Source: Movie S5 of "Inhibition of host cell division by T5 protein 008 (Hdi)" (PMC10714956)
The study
The authors examine a small protein encoded by gene 008 of phage T5, asking what it does in its bacterial host, Escherichia coli, both when made from a plasmid and during phage infection.

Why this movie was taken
It is the infection with wild-type phage, which carries gene 008; companion movies use a phage lacking the gene, or a host with an altered FtsZ (F268V). Here the host is E. coli K-12 with normal-sequence FtsZ, a cell division protein that forms a ring at the division site, tagged with fluorescent mNeon (green). The grey image shows the cell bodies (probably phase contrast). Growing cells were mixed with phage at about 20 per bacterium and spotted at once on an LB-agarose pad. Single panel, one image every 30 s for 20 min; the printed clock is in min:s, with infection at time 0. Scale bar probably 5 µm, as in the matching figure.

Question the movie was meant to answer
What happens to the FtsZ signal and to the cells over the 20 min after adding wild-type T5?

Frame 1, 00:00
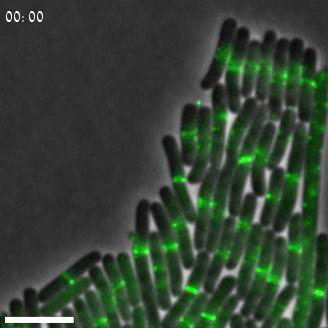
These are rod-shaped *E. coli*, packed side by side, that grow by elongating and then divide in the middle. FtsZ, a tubulin-like GTPase, builds short treadmilling filaments under the inner membrane. Membrane anchors hold them there, while the Min system and the nucleoid keep them away from the poles and off the chromosome. In other work ring subunits exchange with the cytoplasm within seconds, so the Z-ring persists only while assembly keeps pace with loss. It recruits the enzymes that build the septum. T5 injects its DNA in two steps, and its first genes act within minutes; the question is whether a phage carrying gene 008 disturbs this ring.

At time zero the division machinery still looks intact. Many cells carry one FtsZ-mNeon band across mid-cell, with poles nearly free of signal. Some bands are tight and bright, others broad or patchy, and some cells show only diffuse FtsZ, as expected from an unsynchronised population with rings at different stages of assembly. One very long cell has spread, speckled FtsZ and no clear ring. It must have stopped dividing well before infection, since such length takes generations of growth, so it should not be credited to the phage. The phages themselves are not visible.

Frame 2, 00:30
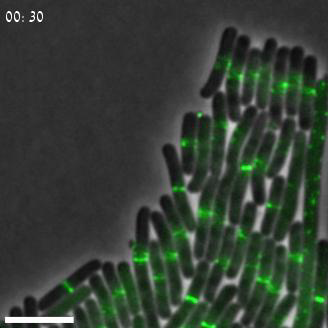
Most cells still hold their division machinery, as expected this soon after infection: mid-cell FtsZ bands persist in nearly all cells that had one, and cell lengths and outlines have not measurably changed. Several bands now look narrower or resolve into bright spots at the two cell edges, as a ring seen side-on would. Slightly better focus could explain that sharpening, so it is not evidence of ring tightening.

One cell beside the long filament differs. Its broad mid-cell band has almost gone, leaving diffuse FtsZ and a trace of signal at the same site, while neighbouring rings stay bright, so focus alone is an unlikely cause. No new septum is visible, so its FtsZ has probably dispersed rather than finished a division. Fast subunit exchange makes loss within 30 s possible. It may be an early-infected cell, if adsorption began before the clock, or a weak, unstable ring fluctuating. One cell cannot separate these.

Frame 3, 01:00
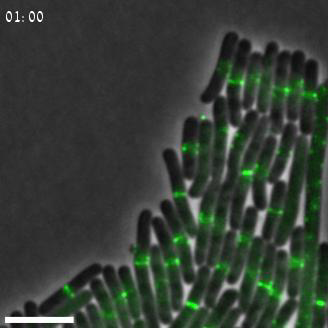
Division machinery keeps running in most cells, with FtsZ rearranging inside bands that stay at mid-cell. In the short cell near the long filament, the brightest part of the ring switches from one side of the cell to the other. Two neighbouring cells nearer the colony edge turn hazy bands into sharper ones with a bright spot at one side. Treadmilling could do this: in other work FtsZ filaments move around the ring at roughly 30 nm/s, close to a cell width in 30 s. Slight refocusing could contribute, and half-minute sampling cannot follow the motion itself.

The cell that lost its band earlier stays diffuse, so that was more than a one-frame flicker. A second cell, in the lower cluster, now loses most of its thin, faint band while adjacent bands persist or brighten. Both losses could be ordinary turnover of weak rings. A phage effect this early remains unproven: there is no population-wide loss, new constriction or measurable elongation.

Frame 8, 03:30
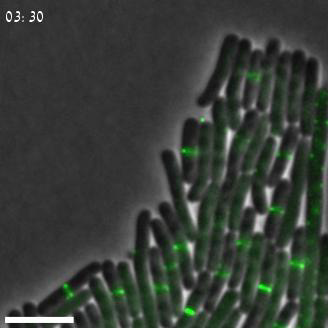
The Z-rings are now coming apart in cell after cell. In the outermost row, four of the cells with clear mid-cell FtsZ lose it between about 01:30 and 03:00, each over roughly 30-60 s. One mid-cluster band loosens into faint stripes before vanishing, as a ring falling apart would. Cells without bands show faint FtsZ along the body, so FtsZ has probably dispersed into the cytoplasm rather than been degraded. Nearly all cells, ringless ones included, still have mottled interiors, so their nucleoids probably remain.

Not every loss means failure. In the lower cluster, the cell whose thin band scattered at 01:00 has rebuilt it by 02:00-02:30, so that was ordinary ring turnover. One compact ring fades as a pale boundary appears at its site, probably a division finishing. Other rings stay bright, and a few cells sharpen new bands, so assembly still works there, perhaps because infection is staggered.

T5's first-step genes are expressed this early, so an FtsZ inhibitor such as gp008 fits. Membrane depolarisation during DNA entry could also release FtsZ's anchors, but in the companion movie with the gene-lacking phage most rings persist over these minutes, so DNA entry alone seems insufficient.

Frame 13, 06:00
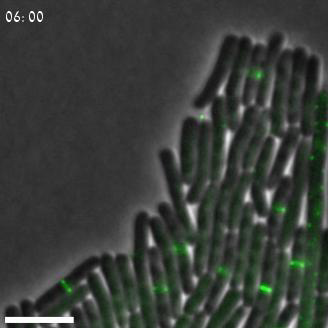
Ring loss continues, and FtsZ goes back to the cytoplasm. Five more cells lose their mid-cell rings by 05:00: one at the colony edge, one just inside it, one near the filament, one in the middle and one in the lower row. The lower-row ring is still crisp at 04:30 and gone by 05:00. The edge cell's ring fades over about a minute while its body signal rises, which supports dispersal over degradation. With subunits exchanging in seconds, blocking reassembly could empty a ring this fast without breaking the protein down.

A sixth, already compact band in the lower cluster behaves differently, shrinking to a small spot before disappearing by 06:00; this is probably a septum closing.

Several rings persist, some hazy or fluctuating, others compact and bright, and the long filament keeps its speckles. Staggered infection could explain these survivors, as could better resistance of mature rings. Cells neither lyse nor clearly elongate, so ring loss comes well before any visible damage to the cell body.

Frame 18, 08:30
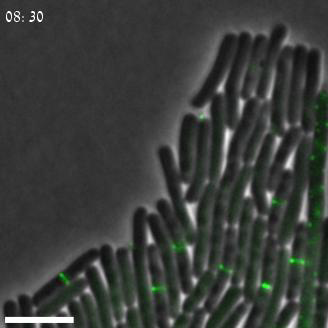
The wave of ring loss has slowed, leaving a minority of cells whose Z-rings hold. Only one clear band goes: in the outermost row, a hazy mid-cell ring fades gradually over about two minutes, slower than the 30-60 s losses before. Its FtsZ-mNeon probably leaves a little faster than it reassembles. No body-signal rise is evident there, and diffuse signal dims in many cells, so photobleaching could hide redistribution; this loss neither supports nor excludes degradation.

Seven other rings persist, and several change from hazy patches into narrow bands, so FtsZ can still assemble in those cells, though focus may add some sharpness. Late or failed infection is one explanation; mature, cross-linked rings resisting an inhibitor is another. One compact ring narrows slightly, perhaps starting to constrict.

A second change follows in cells that lost their rings first: in much of the outermost row the mottled interiors turn smooth, as expected if the phage is breaking down the nucleoids. Cells keep growing, and parts of the colony edge move outward by up to about 0.7 µm, unevenly, as elongating neighbours push. Growth therefore continues while most cells lack a division ring, with no lysis yet.

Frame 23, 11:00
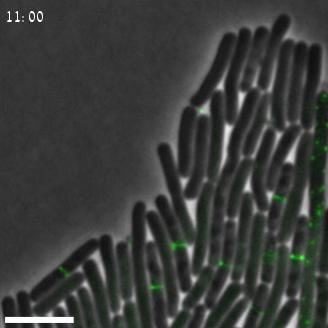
At least one cell still divides and rebuilds its division machinery, so not every host is blocked. In the lower cluster, the brightest compact ring shrinks to a spot by 09:30-10:00 and disappears by 10:30, leaving a cell boundary. FtsZ-mNeon then gathers as a faint, broad band at mid-cell in the upper daughter, probably recycled subunits starting a new ring. Where an inhibitor disperses FtsZ, such reassembly would not be expected.

Elsewhere, one hazy ring tightens by 11:00, while a neighbour weakens to mostly one edge spot, either constricting or failing. The others largely persist.

Most ringless cells now lose the mottling that nearly all cells had at 03:30, while several ring-bearing cells keep it. The mottling is probably the nucleoids, and T5 is thought to degrade host DNA through its first-step protein A1 [PMC7472727]. The smoothing comes several minutes after ring loss, so rings did not vanish because the DNA was already gone. Survivors may therefore be uninfected or late-infected, which I now favour over resistant mature rings. One mottled outer-row cell lacks a ring, but it lost that ring late and may simply be behind. Colony-edge cells keep being pushed outward, so growth continues, without lysis.

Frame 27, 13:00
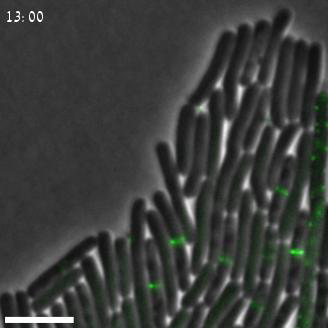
One more host loses its division ring, so the wave has a late tail. In the oblique cell at the colony edge, the ring had dimmed to roughly half between 09:30 and 11:00, holds there through 12:30, and by 13:00 is only a faint smear, with no visible constriction. Bleaching may explain part of the slow dimming, but the final collapse within 30 s matches the early losses and suggests failure of FtsZ assembly rather than septum closure. This cell was probably infected late; its interior already looked fairly uniform, as phage-degraded DNA might, though the contrast is weak.

FtsZ still assembles elsewhere. Below the septum that recently closed, the lower daughter gathers FtsZ into a hazy mid-cell patch, while the upper daughter's broad band remains loose and dims. The ring beside the filament stays compact and bright. Another fluctuates: the one reduced to an edge spot is now a faint band across the cell, so it was probably rearranging rather than constricting. The colony edge still creeps outward, without lysis.

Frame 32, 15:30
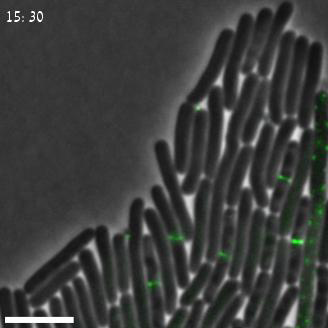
The two newborn daughters struggle to hold their new division rings. In the lower daughter, the mid-cell FtsZ patch flickers from 13:30, then thins and is gone by 15:30. The upper daughter's loose band fades until it barely stands out from the diffuse signal. Nascent rings come and go in healthy cells too, and a newborn cell may need time to gather enough FtsZ; late infection is the other possibility. The upper daughter's interior is still mottled, which argues against advanced infection there. The oblique edge cell loses its last smear and does not reassemble a ring.

Five clear rings remain in the packed cells. The one flanked by two distinct, probably nucleoid masses tightens from a hazy band into a narrow one, while the ring beside the filament stays bright without constricting. FtsZ can therefore still condense in a few hosts, probably uninfected ones. A loose double band nearer the edge becomes thinner and dimmer, so it may be tightening or weakening.

The formerly mottled outer-row cell now looks smoother, which fits host-DNA breakdown following its late ring loss, though focus could contribute. Growth still pushes the edge outward by about 0.5-0.7 µm, without lysis.

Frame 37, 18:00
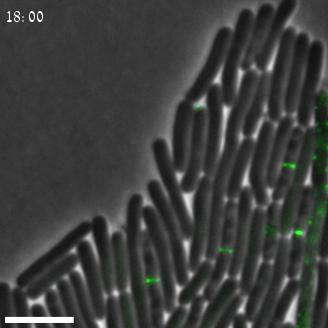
The population has now nearly sorted into two groups: hosts that have lost division and a few that still run it. In the packed cells, the loose double band near the colony edge was the uncertain case, and it fails: still present at 17:00, faint at 17:30 and gone by 18:00, with no visible septum. That cell's interior is smooth, so late infection probably released its FtsZ.

The four other clear rings all lie in mottled cells whose nucleoids probably remain intact. Two tighten into narrow lines, and the bright ring beside the filament shortens across the cell from about 16:30, from roughly 0.8 to 0.5 µm, suggesting that constriction has begun. The upper daughter of the 10:30 division, short and still mottled, gathers FtsZ into a hazy mid-cell patch again from about 16:00. Its ring assembly had only paused, as a young ring may before it stabilises.

This strengthens the link between ring survival and escape from infection. Growth still pushes the lower edge outward by roughly half a micrometre, without lysis.

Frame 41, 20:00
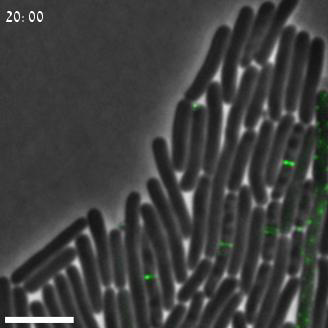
The hosts that kept their Z-rings are still running division, while no ringless, smooth cell visibly rebuilds a ring. Beside the filament, the ring whose constriction I suspected stays compact until 19:30, then dims sharply by 20:00 as a pale boundary separates two mottled halves. This is probably a septum closing and releasing FtsZ, unlike the ring losses that left no boundary. In the lower cluster, another ring shortens to a compact spot, perhaps beginning to constrict. The short mottled daughter turns its hazy patch into a broad, striped band, so its FtsZ is still condensing. Two other rings persist, one faint and spotty.

Smooth-looking neighbours keep elongating, pushing the lower edge outward by up to about half a micrometre, without lysis. Over 20 min, wild-type T5 therefore goes with loss of most Z-rings while growth continues. Rapid dispersal fits gp008 blocking FtsZ assembly, and the companion movies with the gene-lacking phage or the F268V host, where most rings outlast the first five minutes, support that assignment. They do not show how gp008 would act on FtsZ.

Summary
*E. coli* holds its Z-ring by constantly exchanging FtsZ with the cytoplasm, so a ring disappears within seconds to a minute once reassembly fails. At 00:00 more than twenty cells carry mid-cell FtsZ bands. Of two isolated losses by 01:00, one is permanent and the other ring reforms by about 02:00; a wave of losses follows between about 01:30 and 05:00. Each ring usually goes over 30-60 s without a visible septum, and some cell bodies brighten as FtsZ probably disperses. About a dozen rings remain at 03:30 and seven at 08:30, with late losses at 13:00 and 18:00.

Some compact rings instead shrink or fade as a cell boundary appears, so a few hosts probably finish dividing (by 03:30, 06:00, 10:30 and 20:00). Nearly all cells are mottled at 03:30; ringless cells then turn smooth, mostly between about 06:00 and 11:00, while the last ring-bearing cells stay mottled and probably keep their nucleoids. One daughter starts a band at 11:00, nearly loses it by 15:30 and rebuilds it by 20:00. Ringless cells continue to elongate: the oblique edge cell lengthens by roughly 30% over the movie. No cell visibly lyses.

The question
After wild-type T5 is added, most cells lose their Z-rings, mainly within five minutes, yet continue growing without lysing through 20 min. The movie answers this descriptive question clearly: 00:00 and 03:30 show the rapid loss, 08:30 the few remaining rings, and 15:30 and 20:00 the growing, mostly ringless population. A minority keeps rings or completes division, probably because those cells escaped infection or were infected late.

The movie alone answers the cause only partly, because the phage, its DNA and gp008 are not visible. The companions help. By 05:00 about 30% of countable FtsZ foci remain here, against nearly 90% with the gene-lacking phage and no loss in the F268V host infected with wild-type T5. The early loss therefore depends on the gene and on normal FtsZ, and DNA entry alone does not seem enough. Foci also become fewer and dimmer in those movies by 20:00, at least partly through bleaching, so the contrast is clearest in the first 5-8 min. Each condition is one field, and none shows how gp008 acts on FtsZ.

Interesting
1. Rings go first and mottling goes several minutes later, cell by cell. This order suggests that FtsZ dispersal is not a consequence of host-DNA loss, and that smoothness marks infected cells. Moderately sure: contrast is weak, but overall focus is steady, and an outer-row cell that lost its ring late also smoothed late. Test with a nucleoid marker and labelled phage; an A1 mutant is less clean, since A1 is also needed for second-step DNA transfer [PMC7472727].

2. The long filament keeps speckled FtsZ throughout. It may be uninfected, hold enough FtsZ to titrate an inhibitor, or contain inert clusters. The persistence is clear, the cause unknown. Test by making filaments before infection, varying FtsZ level and measuring recovery after photobleaching.

3. Diffuse FtsZ-mNeon brightens in some cells at ring loss, then becomes very dim in ringless cells by 20:00. Total signal falls about as steeply with the gene-lacking phage (to roughly 10% by 20:00, against 4% here), so bleaching probably explains much of it; host shut-off with dilution by growth, or later FtsZ degradation, could add to it. Test with uninfected cells under identical illumination and an FtsZ immunoblot time course.

